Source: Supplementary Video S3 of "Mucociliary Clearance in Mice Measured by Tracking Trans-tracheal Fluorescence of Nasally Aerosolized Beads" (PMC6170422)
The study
The authors develop a way to measure mucociliary clearance in mice. An anaesthetised mouse inhales aerosolized fluorescent beads through the nose, and the beads are then viewed through the wall of the exposed but unopened trachea.

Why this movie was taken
It is an example recording from a mouse given 1x beads (200 nm, yellow-green, 2% solids) in isotonic saline for 5 min. Mice were mostly C57Bl/6N under isoflurane, and most were euthanised just before imaging; neither is stated for this animal. Single panel, greyscale, dissecting microscope with 470 nm illumination and a 520 nm long-pass filter. Bright signal is bead fluorescence, but single beads are too small to see, so visible spots are groups of beads. In similar images from the paper tracheal rings are faintly visible and some bright areas are reflection artefacts. The on-screen label, which is incomplete in the first frame, reads "7/11/16, Mouse #2, 1:40-2:00 min", apparently a 20 s stretch of the recording. Scale bar 500 µm (printed "500uM").

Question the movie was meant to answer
How do the fluorescent groups of beads in the trachea behave over time, and do they all behave alike?

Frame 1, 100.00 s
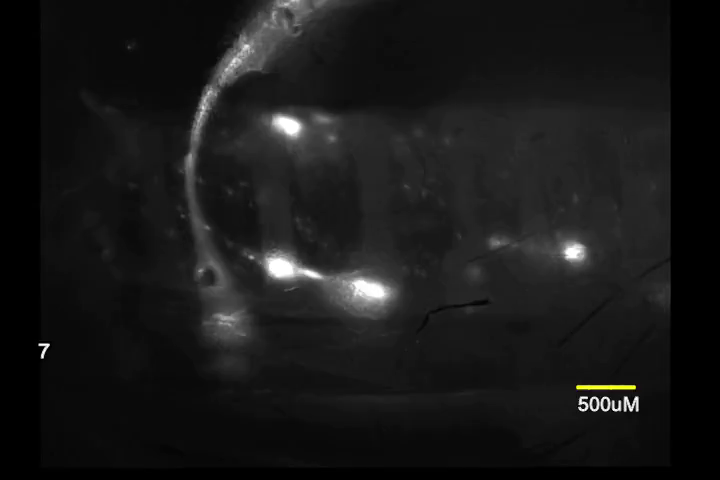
The mouse trachea is a cartilage-ringed tube lined by ciliated and secretory cells, seen here through its intact wall; the faint paler bands across it are probably the rings. From other work, cilia beat many times a second in a thin watery layer, and their coordinated strokes push fluid and mucus toward the larynx, where it is swallowed. Secretory cells supply mucins such as Muc5b, which can bind particles into larger loads. Cilia are driven by their own ATP, so they can keep beating for a while after death. The inhaled 200 nm beads act as foreign particles, and their movement will report how well each patch of lining and its mucus transports them.

At this moment the airway holds a very uneven load. A few large deposits, roughly 200–400 µm across, shine among many small, faint groups. Two large deposits near one side of the tube are joined by a thin bead-filled strand, which suggests that mucus holds them together, although mucus itself is unlabelled. The bright curved band crossing the trachea is probably overlying tissue or reflection, not airway cargo. One frame cannot show which groups are travelling, which are stuck, or which way the larynx lies.

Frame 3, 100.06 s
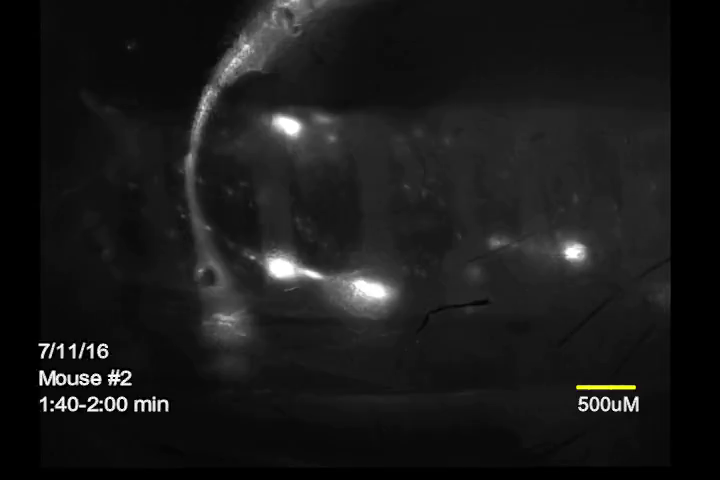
The lining has not visibly moved any of its cargo in these 0.06 s. The large deposits, the strand joining two of them and the small faint groups all keep their places and shapes, and only the label has completed.

This does not show that transport has stopped. In other work, mouse tracheal cilia beat roughly ten times a second (PMC2654158), so each cilium would have time for only about one stroke. Bead groups on the intact mouse tracheal wall averaged about 3.3 mm/min, or 55 µm/s (PMC8959816), which would carry a load only about 3 µm here, too little to see. Even a load moving at 150 µm/s would shift only about 10 µm, close to the smallest step that can be judged. The stillness therefore argues only against very fast movement, well above 200 µm/s. Stuck groups and groups riding at ordinary speed would look the same, and longer intervals are needed to separate them.

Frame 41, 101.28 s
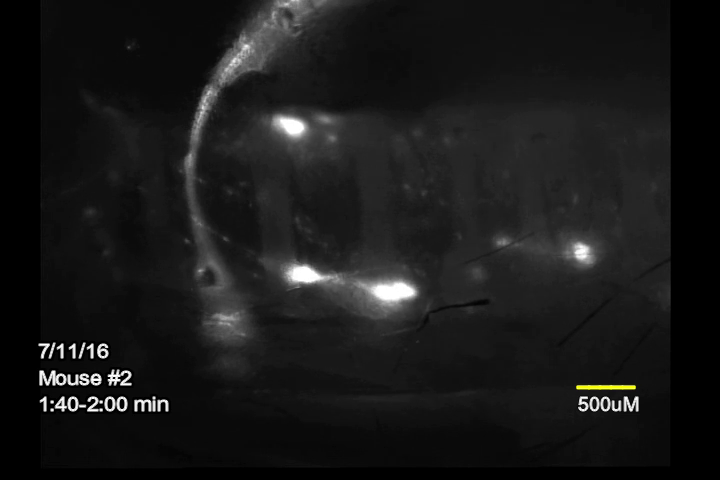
The airway lining is carrying its cargo along the tube, but not all of it at the same pace. The two joined deposits travel about 200 µm in 1.2 s (roughly 160 µm/s), while the large deposit near the opposite edge and the bright group farther ahead advance only about 30–65 µm the same way. Several faint groups between the rings barely move, and the rings stay put, so this is transport along the lining rather than a shift of the trachea.

The beaded tail behind the pair is a file of small groups crossing the curved band at roughly 140–150 µm/s. They run at about 30° to the tube's long axis and head into the pair's path, so small and large loads share one fast, oblique stream.

The shared direction fits coordinated ciliary strokes and is probably toward the larynx. The joined deposits keep their spacing while the strand between them thins and the rear deposit lengthens, as a deformable mucus load might. The slow and still groups may be less well coupled to cilia or stuck to the surface.

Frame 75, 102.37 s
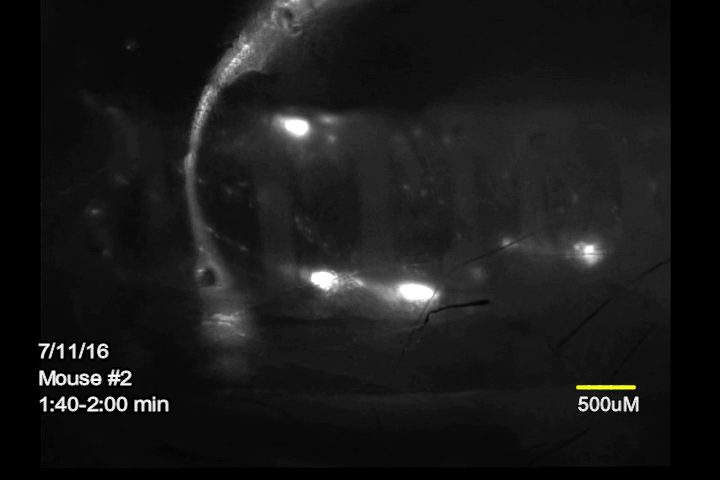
The ciliated lining keeps its cargo moving, with much the same unevenness as before. The paired deposits glide on steadily at about 150–170 µm/s, covering roughly 165–190 µm with their spacing almost unchanged. The bright group ahead moves at about 60 µm/s and the deposit near the opposite edge at about 35 µm/s in the same direction, while several faint groups between the rings stay put.

Each load's pace persists, so these differences are unlikely to be momentary pauses. Cilia probably couple unequally to each load through mucus or fluid, or drive differs locally. The tube's roundness cannot explain the slow edge load, because it foreshortens movement around the tube, not along it.

The fine mesh between the paired deposits stays nearly fixed while the rear one slides up to it and turns speckled. It is therefore probably wall or overlying tissue lit by the beads, so my earlier reading of a thinning mucus strand and deforming load now looks less secure. Similar speeds could hold the pair's spacing without a physical link.

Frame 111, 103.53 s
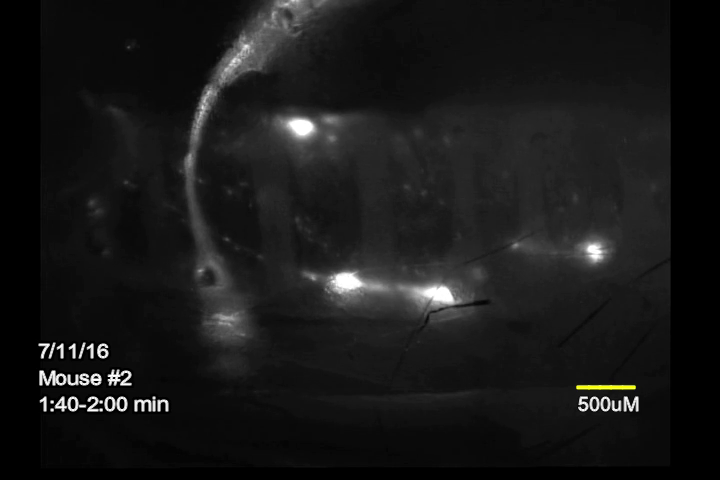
The ciliated lining carries the paired deposits onward without pause, about 180–200 µm in 1.16 s (150–170 µm/s). The opposite-edge deposit still creeps at about 35–40 µm/s, and the bright group ahead moves at about 60 µm/s with its faint trailing spot keeping pace. A thin chain of small groups behind the pair also advances, at very roughly 120 µm/s, while specks between the rings ahead of it hardly move. Size alone therefore does not set speed; local ciliary drive, or how well mucus couples each load to the cilia, probably matters more.

The rear deposit now lies under the fixed mesh and looks speckled, supporting the idea that it lights texture in overlying tissue. The leading deposit's cut-off front is probably shadowed by a dark overlying line, rather than deformed. A smooth streak still spans the pair beyond the mesh, so a bead-bearing mucus strand remains possible, though scattered light could look similar. A small tail travels behind the rear deposit, perhaps brighter because it has cleared a ring.

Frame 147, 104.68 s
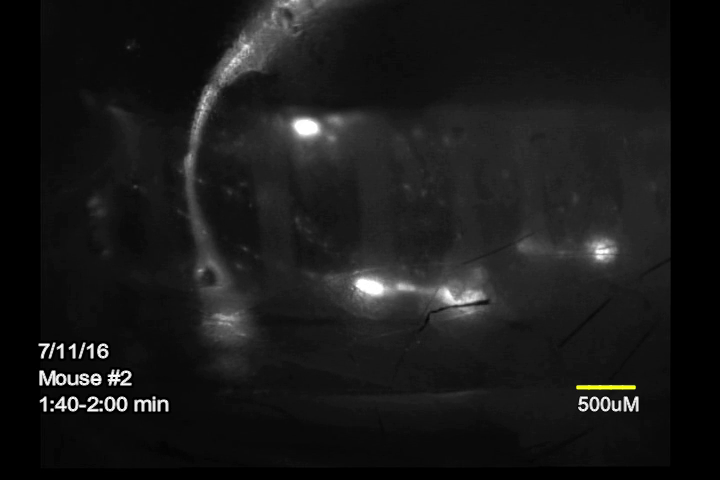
The ciliated lining keeps carrying the rear paired deposit at about 170–190 µm/s (roughly 200 µm in 1.15 s), while the opposite-edge deposit creeps at about 35–40 µm/s and the bright group ahead moves at about 65–70 µm/s. Three different paces have now persisted for several seconds, so a lasting difference in local ciliary drive or mucus coupling is more likely than brief pauses.

The rear deposit turns from speckled to smooth as it leaves the fixed mesh, so it did not break up, and the mesh almost certainly overlies it. The leading deposit's bright part shrinks nearly in place while light spreads beyond the dark line. The load is probably passing beneath scattering tissue at its former speed, although slowing or spreading cannot be excluded.

A spot brightens between the pair but stays almost still until it lengthens forward late. A clearer window in the tissue or a lagging bead group could explain this, so it is weak evidence for a mucus strand travelling with the pair.

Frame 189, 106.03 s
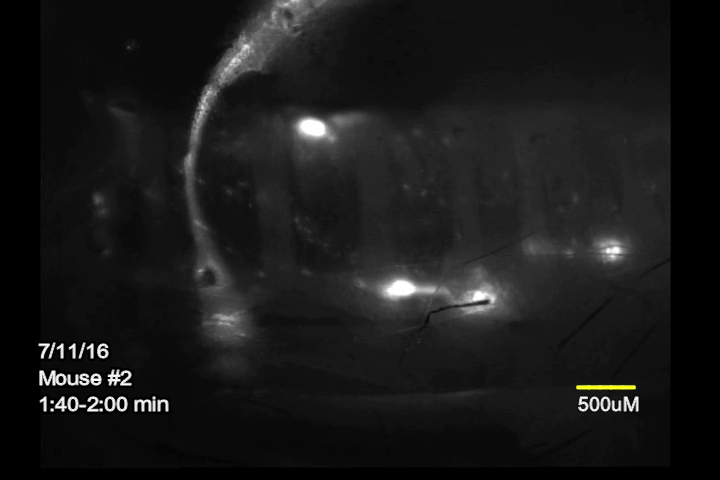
The lining moves the rear paired deposit about 250 µm in 1.35 s, roughly 185 µm/s. That is at or slightly above its earlier pace, so ciliary drive is not weakening along this stretch. The opposite-edge deposit (about 40 µm/s) and the bright group ahead (about 55–70 µm/s) remain much slower. The mesh dims as the rear deposit leaves it, as expected of overlying tissue lit by passing beads.

The leading deposit's brightest part shifts from the rear to the front of its lit patch. It is probably still moving beneath the dark line and scattering tissue, which makes stalling less likely.

The spot between the pair leaves the edge of the ring and stretches into a smooth streak, advancing about 230 µm and nearly keeping pace with the rear deposit behind it. A fixed window in the tissue would not travel, so this is probably a small load riding in the same stream. A bead-bearing mucus strand linking the pair is plausible but not shown.

A speck just ahead of the opposite-edge deposit stays still as the deposit closes on it. It may be stuck beads, or tissue lit from below.

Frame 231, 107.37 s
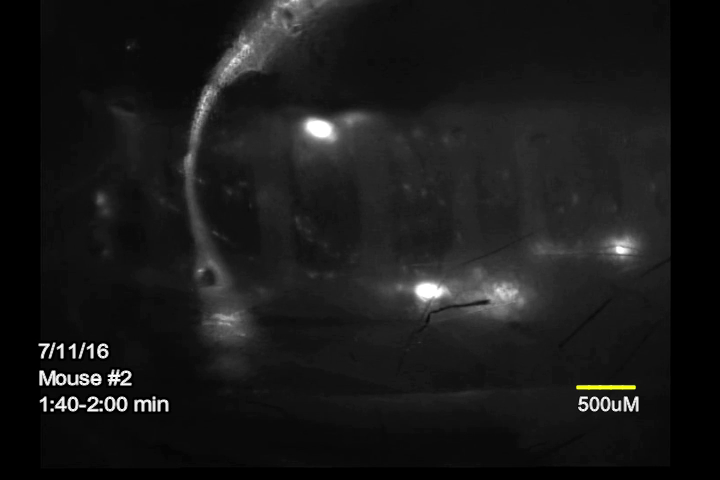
The ciliated lining carries the rear paired deposit another 230 µm or so in 1.34 s, about 170 µm/s, within its earlier range. The opposite-edge deposit (roughly 40 µm/s) and the bright group ahead (about 50–60 µm/s) remain far slower, so the lasting differences in transport persist along this stretch.

The leading deposit probably has not stalled. Light fades beside the dark line while a speckled patch farther along brightens, as the mesh did earlier when the rear deposit passed beneath it. Its centre of light shifts about 200 µm, similar to the rear deposit's advance, though scattering makes that speed uncertain.

The small load between the pair runs up to a fixed edge near the dark line and its light is cut off there, just where the leading deposit was clipped. Overlying tissue probably hides it, so the rear deposit seeming to close on it does not show that it slowed.

Behind the pair, more small groups follow along the same path at roughly 125 µm/s. They are clear in the gaps between rings and fade beneath each ring, as loads inside the airway should.

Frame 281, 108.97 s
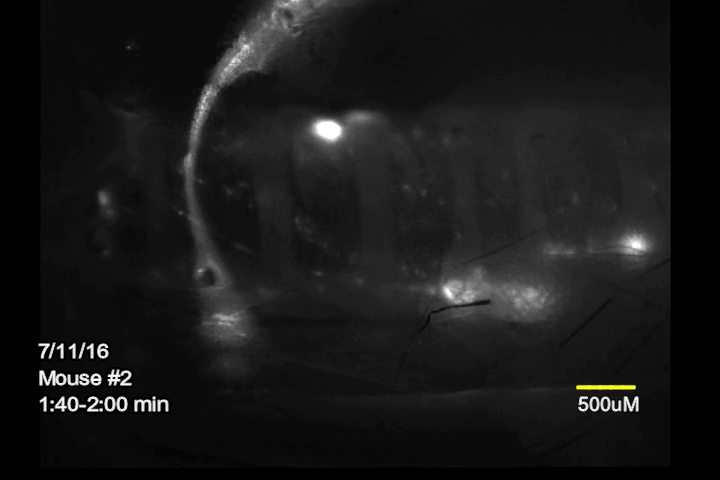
The ciliated lining is carrying the rear paired deposit under the same covering tissue that hid its partner. Its trailing edge advances about 220 µm in 1.6 s (roughly 140 µm/s), but its bright front is clipped at a fixed edge near the dark line and speckled light brightens beyond it. The leading deposit went through the same sequence here, so both are probably intact loads seen through scattering tissue, not loads that stall or break up. A small tail still follows the rear deposit at similar speed, so its cilia are probably still driving it.

The leading deposit's patch broadens and shifts only about 150–170 µm (around 100 µm/s). It may have slowed, but the light is too diffuse to distinguish slowing from deeper scatter.

The opposite-edge deposit (about 40 µm/s) and the bright group ahead (about 70 µm/s) keep their slower paces, and many faint specks between rings stay put, so the uneven transport persists.

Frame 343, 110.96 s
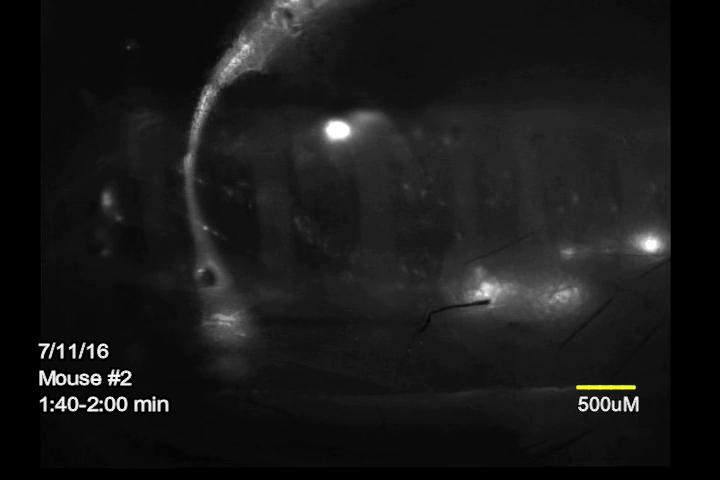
The ciliated lining is still moving both paired deposits beneath the covering tissue. The leading deposit's centre of light shifts roughly 260–340 µm in 2 s (about 130–170 µm/s), so the slowing I considered last time was more likely scatter than weaker ciliary drive. The rear deposit's light advances roughly 110–150 µm/s, less certainly because fixed tissue texture shapes it: one patch above the dark line brightens and stays in place as the load passes below. The apparent gap between the deposits is therefore poor evidence for or against a mucus link.

The opposite-edge deposit (about 45 µm/s) and the bright group ahead (about 70 µm/s) hold their slower paces. Well behind the pair, a tiny group crosses the curved band at roughly 120 µm/s while nearby specks hardly move. Even a small load can thus be carried fast, which again favours local ciliary drive or mucus coupling over size as the probable cause of uneven clearance.

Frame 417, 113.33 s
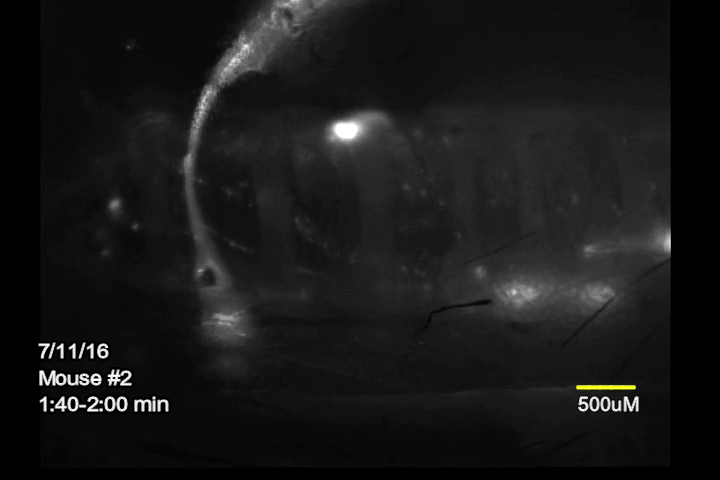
The ciliated lining still carries the paired deposits forward together, now with nearly equal shifts of about 250–300 µm in 2.4 s (roughly 105–130 µm/s). That is below their earlier 150–200 µm/s. Ciliary drive may be weaker here, but both loads are seen through speckled tissue that blurs their positions, so a true slowdown is unproven. The small spot left above the dark line stays put and dims as the rear deposit moves away, so it is probably tissue lit from below or stuck beads.

The opposite-edge deposit creeps at about 30 µm/s. The bright group ahead is leaving the field, while its trailing spot advances at about 75 µm/s.

Beyond the curved band, a bright group that had been creeping at about 20 µm/s picks up to nearly 80 µm/s. It does so close to where a fainter group just ahead, now at about 65–70 µm/s, gained its own speed around two seconds earlier. A third group nearby hardly shifts. The same change at one place in two loads points to better-driven lining there, probably more or better-aligned cilia, rather than one load working loose.

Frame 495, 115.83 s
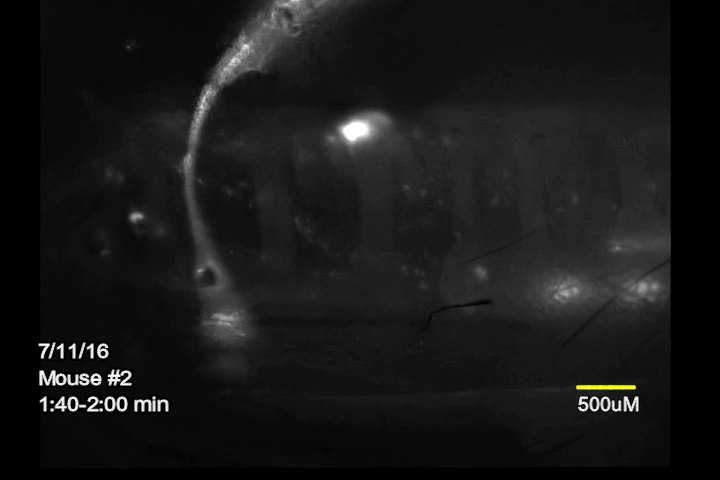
The ciliated lining is carrying the paired deposits at close to their earlier pace, each advancing about 370–430 µm in 2.5 s (roughly 150–170 µm/s). The slowdown in my last note was therefore brief or a product of blurring tissue; ciliary drive has not failed here. Fixed dark lines and texture still break up their light, so their internal structure remains unreadable.

The opposite-edge deposit keeps creeping at about 30 µm/s. The bright group has left the field, and its trailing spot follows at about 95 µm/s, faster than before.

Beyond the curved band, the group that picked up speed now holds about 80–90 µm/s and drifts obliquely, along the same slant that small groups have followed across the band since the start. A neighbour stays put. Having gained speed, it keeps it, so it has entered a better-driven lane rather than been briefly jolted.

The spot above the dark line barely moves although the rear deposit is now some 700 µm away, and it is clearly brighter than before the pair arrived. Beads held at the lining are therefore likelier than tissue lit from below.

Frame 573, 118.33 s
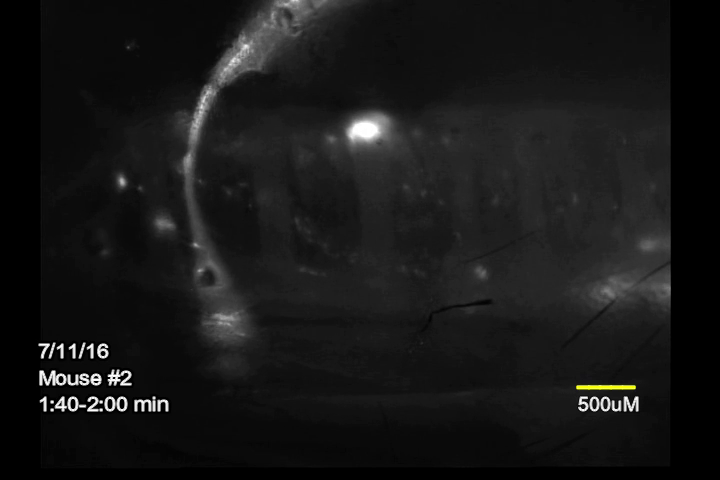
The ciliated lining carries the rear paired deposit another 350–400 µm in 2.5 s (about 150 µm/s) while its partner slips out of the field, so this fast lane shows no lasting slowdown. Small faint groups still enter it far behind the pair. The opposite-edge deposit creeps on at about 30 µm/s. The spot that trailed the departed bright group now moves at about 100–110 µm/s, so it is probably entering better-driven lining or loosening from its surroundings.

Beyond the curved band, the group that sped up averages about 95 µm/s on its oblique course and is still quickening. A tiny group ahead of it reaches the band along a similar slant at roughly 120–135 µm/s, having quickened at the same place. A neighbour nearer the opposite edge rises from about 20 to 65 µm/s at a similar distance from the band, and another stays put. Shared slant and shared place of acceleration fit a local pattern in ciliary stroke direction and strength, rather than quirks of single loads.

The spot above the dark line creeps by at most a few micrometres a second and keeps its brightness with the rear deposit now about 1.1 mm away, strengthening the case for beads held at the lining.

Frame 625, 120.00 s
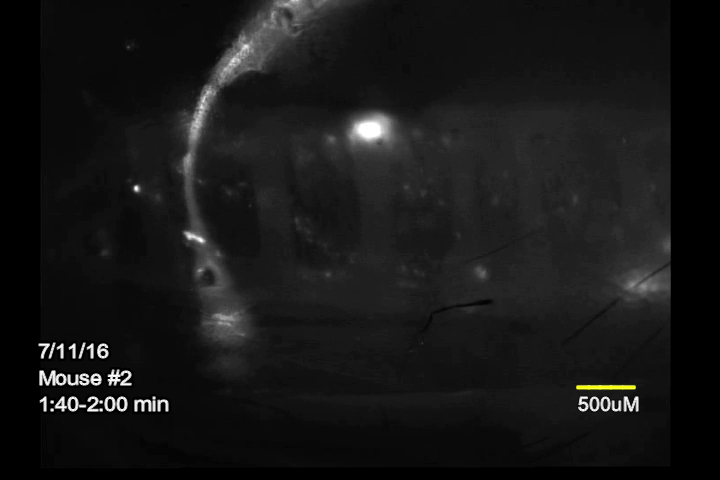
The ciliated lining beyond the curved band now carries three small groups along a shared slant, which strengthens the case for a local tilt in ciliary stroke or fluid flow. The tiny leading group crosses the band at about 110–130 µm/s. The hazy group behind it moves at roughly 160 µm/s, up from 95, having quickened close to where the leader did. The neighbour now makes about 85 µm/s, while another group still stays put. Repeated pickups at the same place favour better-driven lining over loads working loose.

The hazy group resolves into a sharp streak as it reaches the band. It is probably a mucus-bound strand emerging from under scattering tissue, though real stretching by uneven drive is possible, and unmasking may inflate its speed slightly.

The rear paired deposit is leaving the field at about 160 µm/s, and far behind it new small groups follow the same path at roughly 125 µm/s. The opposite-edge deposit creeps at about 25 µm/s, and the spot above the dark line hardly moves. Over these 20 s, clearance therefore ran one way but very unevenly, in narrow fast and slow lanes beside lining whose specks never moved.

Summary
The mouse trachea clears inhaled particles when cilia on its lining beat together and push mucus and fluid, known from other work to move toward the larynx. Beads are labelled here; cilia and mucus are not, so they are inferred. Between 100 and 120 s all clear transport ran the same general way along the tube, probably toward the larynx, while the rings stayed put. It was confined to a few narrow streams; dozens of faint specks on the wall between them did not move. Two large paired deposits moved at about 150 µm/s. The leading one left the field by 118.33 s and the rear one was leaving at 120 s, after about 3 mm. From about 104 s they passed beneath scattering tissue, so their apparent breakup and slowing are unreliable. The opposite-edge deposit advanced only about 700 µm (35 µm/s). A bright group ahead left near 113 s at about 60 µm/s, while its trailing spot sped up from about 40 to 100 µm/s. Small groups crossed the curved band along a shared slant from 100 s onward and fed the pair's path; beyond the band some sped up from about 110 s.

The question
Bead groups do not all behave alike. Some move fast and steadily, some creep, some change pace, and others stay nearly fixed throughout. The movie answers this clearly for bright loads in this animal: comparing 100.00, 102.37 and 107.37 s separates the fast pair from the slow opposite-edge deposit, and 113.33 and 120.00 s show the difference lasting. Changes of pace appear between 110.96 and 120.00 s. It answers only partly for faint groups, because some fixed specks could be wall texture, and for speeds beneath covering tissue. It does not show why the loads differ, and one 20 s stretch cannot show how typical this is. Related work with this method also found streams and rafts at different rates, often oblique to the tube, beside stuck beads (PMC8959816), and the paper's two other recordings likewise show movement in narrow lanes.

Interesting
1. Loads pass fixed spots without sweeping them away. A speck beside the opposite-edge deposit's path reappears behind it at 120 s. The spot above the dark line was faintly present at 100 s, is brighter after the pair passed, and shifted only about 50 µm in 20 s. Beads may adhere to cells, be added by passing loads, or lie outside the moving mucus. Moderately sure; opening the trachea for confocal imaging with labelled mucins would test this.

2. Size does not set speed: tiny groups crossing the band moved at about 110–150 µm/s, while the large opposite-edge deposit crept. Local ciliary drive or mucus coupling may matter more; in other work only about 40% of mouse tracheal lining cells are ciliated, in scattered patches (PMC8959816). Confident of the observation, less of the cause; map ciliary beating and mucus along tracked paths.

3. Place seems to set pace beyond the band. Two groups passing two to three seconds apart sped up at nearly the same positions, from about 20–40 to 70–80 µm/s and later to 130–160. Local ciliary drive could explain this, though a bend or tilt of the trachea could shorten apparent travel there. Moderately sure of the pattern, low confidence in the cause; track repeated bead doses, then image ciliary density and orientation at that site.

